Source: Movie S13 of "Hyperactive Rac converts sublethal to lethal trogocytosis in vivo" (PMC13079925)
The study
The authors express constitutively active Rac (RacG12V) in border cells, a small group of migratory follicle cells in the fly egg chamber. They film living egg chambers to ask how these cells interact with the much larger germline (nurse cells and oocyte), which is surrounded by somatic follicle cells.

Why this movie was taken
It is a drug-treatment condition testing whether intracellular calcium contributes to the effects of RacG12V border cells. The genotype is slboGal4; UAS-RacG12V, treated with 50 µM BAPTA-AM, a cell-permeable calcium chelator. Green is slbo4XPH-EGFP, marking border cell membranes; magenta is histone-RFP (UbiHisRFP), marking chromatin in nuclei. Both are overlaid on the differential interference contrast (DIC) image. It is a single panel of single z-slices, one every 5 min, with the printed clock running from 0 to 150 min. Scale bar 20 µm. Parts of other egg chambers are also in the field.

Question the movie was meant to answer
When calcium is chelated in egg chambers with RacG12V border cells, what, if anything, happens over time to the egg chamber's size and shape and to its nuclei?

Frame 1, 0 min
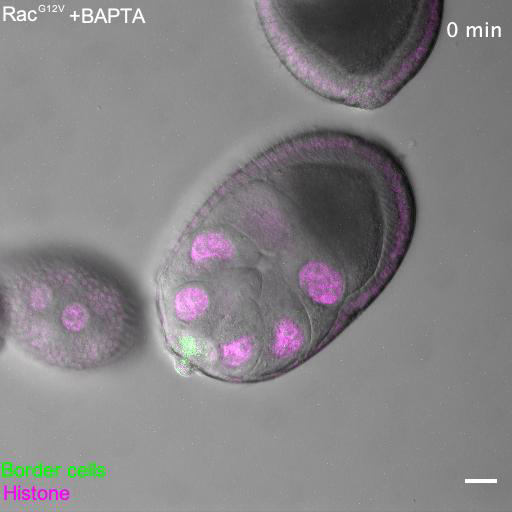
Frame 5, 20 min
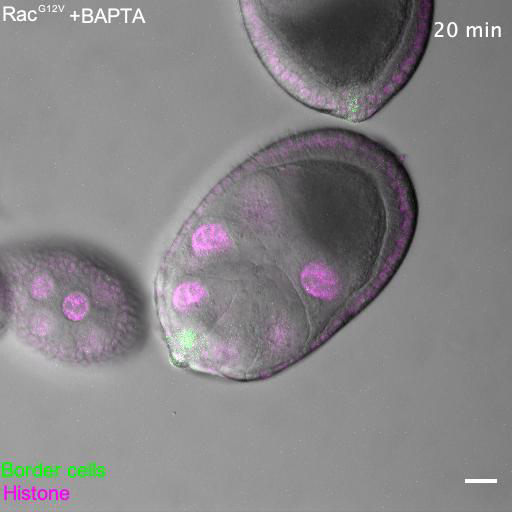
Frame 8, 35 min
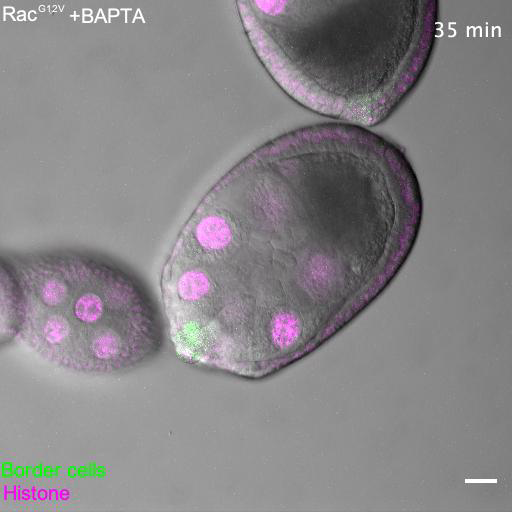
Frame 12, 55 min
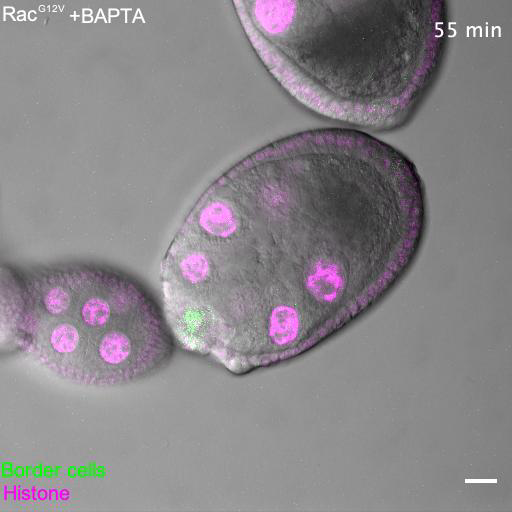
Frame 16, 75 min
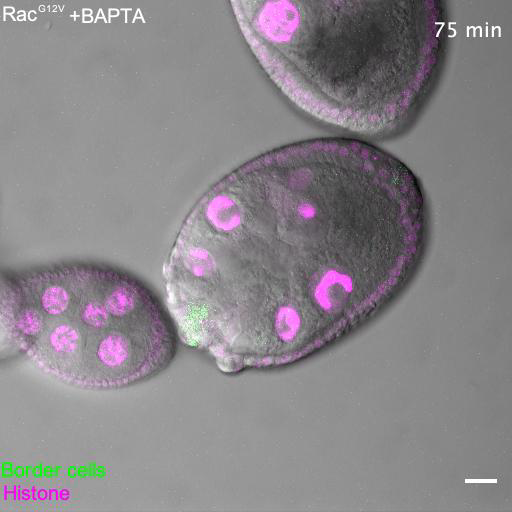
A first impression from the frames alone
Nurse cell chromatin condenses fully inside a chamber that does not collapse. The frames show nurse cell histone-RFP going from dispersed to compact bodies, while the chamber stays ovoid, shortening about 5% and broadening slightly. My notes record that the untreated RacG12V chamber draws in at its anterior end before its chromatin condenses. Inference: tissue shrinkage is probably calcium-sensitive, for example through actomyosin or cortical contraction, and nuclear collapse does not need it. This rests on one chamber per condition in single sections.

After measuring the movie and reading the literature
Dying egg chamber barely shrinks in calcium chelator
In one fly egg chamber soaked in a calcium chelator, the nurse cell nuclei condensed into compact bodies while the chamber kept almost its whole outline; the source paper already shows this chamber and plots the reduced shrinkage.

A dying germline in these RacG12V egg chambers normally shrinks first and condenses its chromatin later. The question is whether calcium chelation lets the nuclei collapse inside a chamber that keeps its size. The tests needed to prove a calcium mechanism (LacZ plus BAPTA, volume stacks, a contraction test) are not in these movies.

The observation holds in 1 of 1 measurable BAPTA chamber. Its outline changed by -2% in area over 150 min, 8% shorter and 7% wider, while nurse nuclei went from rings to crescents to compact bodies by about 90 min. Brightness alone is a poor marker: a fixed cut picked 3 of 7 nuclei here, 3 of 9 with Q-VD and 2 of 5 in a healthy young chamber. The shape sequence is the evidence.

The whole outline includes the oocyte, so I traced the nurse compartment by hand, once and unblinded. It lost about 7% by 50 min, against about 21% in the untreated chamber of Movie S11, with error of about 3%. An automatic estimate in S11 found no loss, but it counted the heaped follicle cells as germline. The LacZ chamber grew 16% by 90 min.

The interpretation is partly supported. The paper's groups show less shrinkage with BAPTA at p=0.05, with overlapping points. BAPTA also lowered condensation from 79% to 46%, so condensation is not simply independent of calcium. Contraction was untested and the authors' calcium dye showed no change.

Other readings survive. The chamber was already stubby at the first frame, after 45 min in drug. Cell borders fade from about 35 min while interior sharpness rises, so simple defocus is unlikely and a somewhat different death is possible. BAPTA can act independently of calcium, though fewer chambers die with it.

The finding is in the source paper. Fig. 4I is this chamber, with condensation arrows but no shrinkage arrow; Fig. 4L plots the reduced shrinkage; the text raises the actomyosin idea. Missing is shrinkage split by whether each chamber died, which the authors could plot from movies they already have.

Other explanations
1. Shrinkage mostly over before frame 1 (about 20%). FOR: L/W already 1.60 against 1.95 for LacZ; bleb at the anterior tip at 0 min; 45 min in drug before imaging. AGAINST: nuclei still dispersed at 0 min; stages may differ.
2. Chamber-to-chamber variation (about 20%). FOR: 1 against 1 chamber here, overlap in Fig. 4L. AGAINST: group shift.
3. BAPTA toxicity or a different death with loss of internal borders (about 10%). FOR: borders fade from about 35 min; interior DIC sharpness rises, 1.89 to 2.47 by 45 min, so simple defocus does not explain the fading; darkest oocyte/background 0.24 to 0.39; 2 of 2 late chambers in the field die; no LacZ+BAPTA group in Fig. 4J; BAPTA can act independently of calcium. AGAINST: fewer chambers die with BAPTA; 1 of 1 young chamber survives.
4. Single slices hide real volume loss. Not excluded.

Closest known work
PMC13079925 (opened; source) is the nearest: same chamber, same result, group plots. Left as new: only the per-chamber pairing and the numbers, 7% against 21%, one chamber each. PMC3430301 (opened at search terms): apoptotic volume decrease precedes kinase activation in HeLa; no BAPTA test in the passages read. PMC8228772 (opened at search terms): review of mid-oogenesis germline death and condensation; no BAPTA in the passages read. PMC10491774 (opened at search terms): calcium-independent BAPTA effects, a caution. PMC2518916 (abstract only): BAPTA-AM implicates calcium in much drug-induced apoptosis.

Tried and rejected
Polar edge tracing locked onto inner borders in the main movie: discarded. Watershed frames merged with the touching upper chamber (S13 105-120 min; S10 from 75 min in a check, from 100 min) excluded. A yolk-border estimate in S11 showed no nurse shrinkage (39,275 to 41,941 px), against my reading; it counted heaped anterior follicle cells and missed the curved oocyte border, so it was replaced by hand tracing. S11 total area (67,701 to 56,897 px) unused: the oocyte end leaves the frame. A brightness cut for condensation failed to separate conditions. A check gave no output and was rerun. Folder other4 was not used.

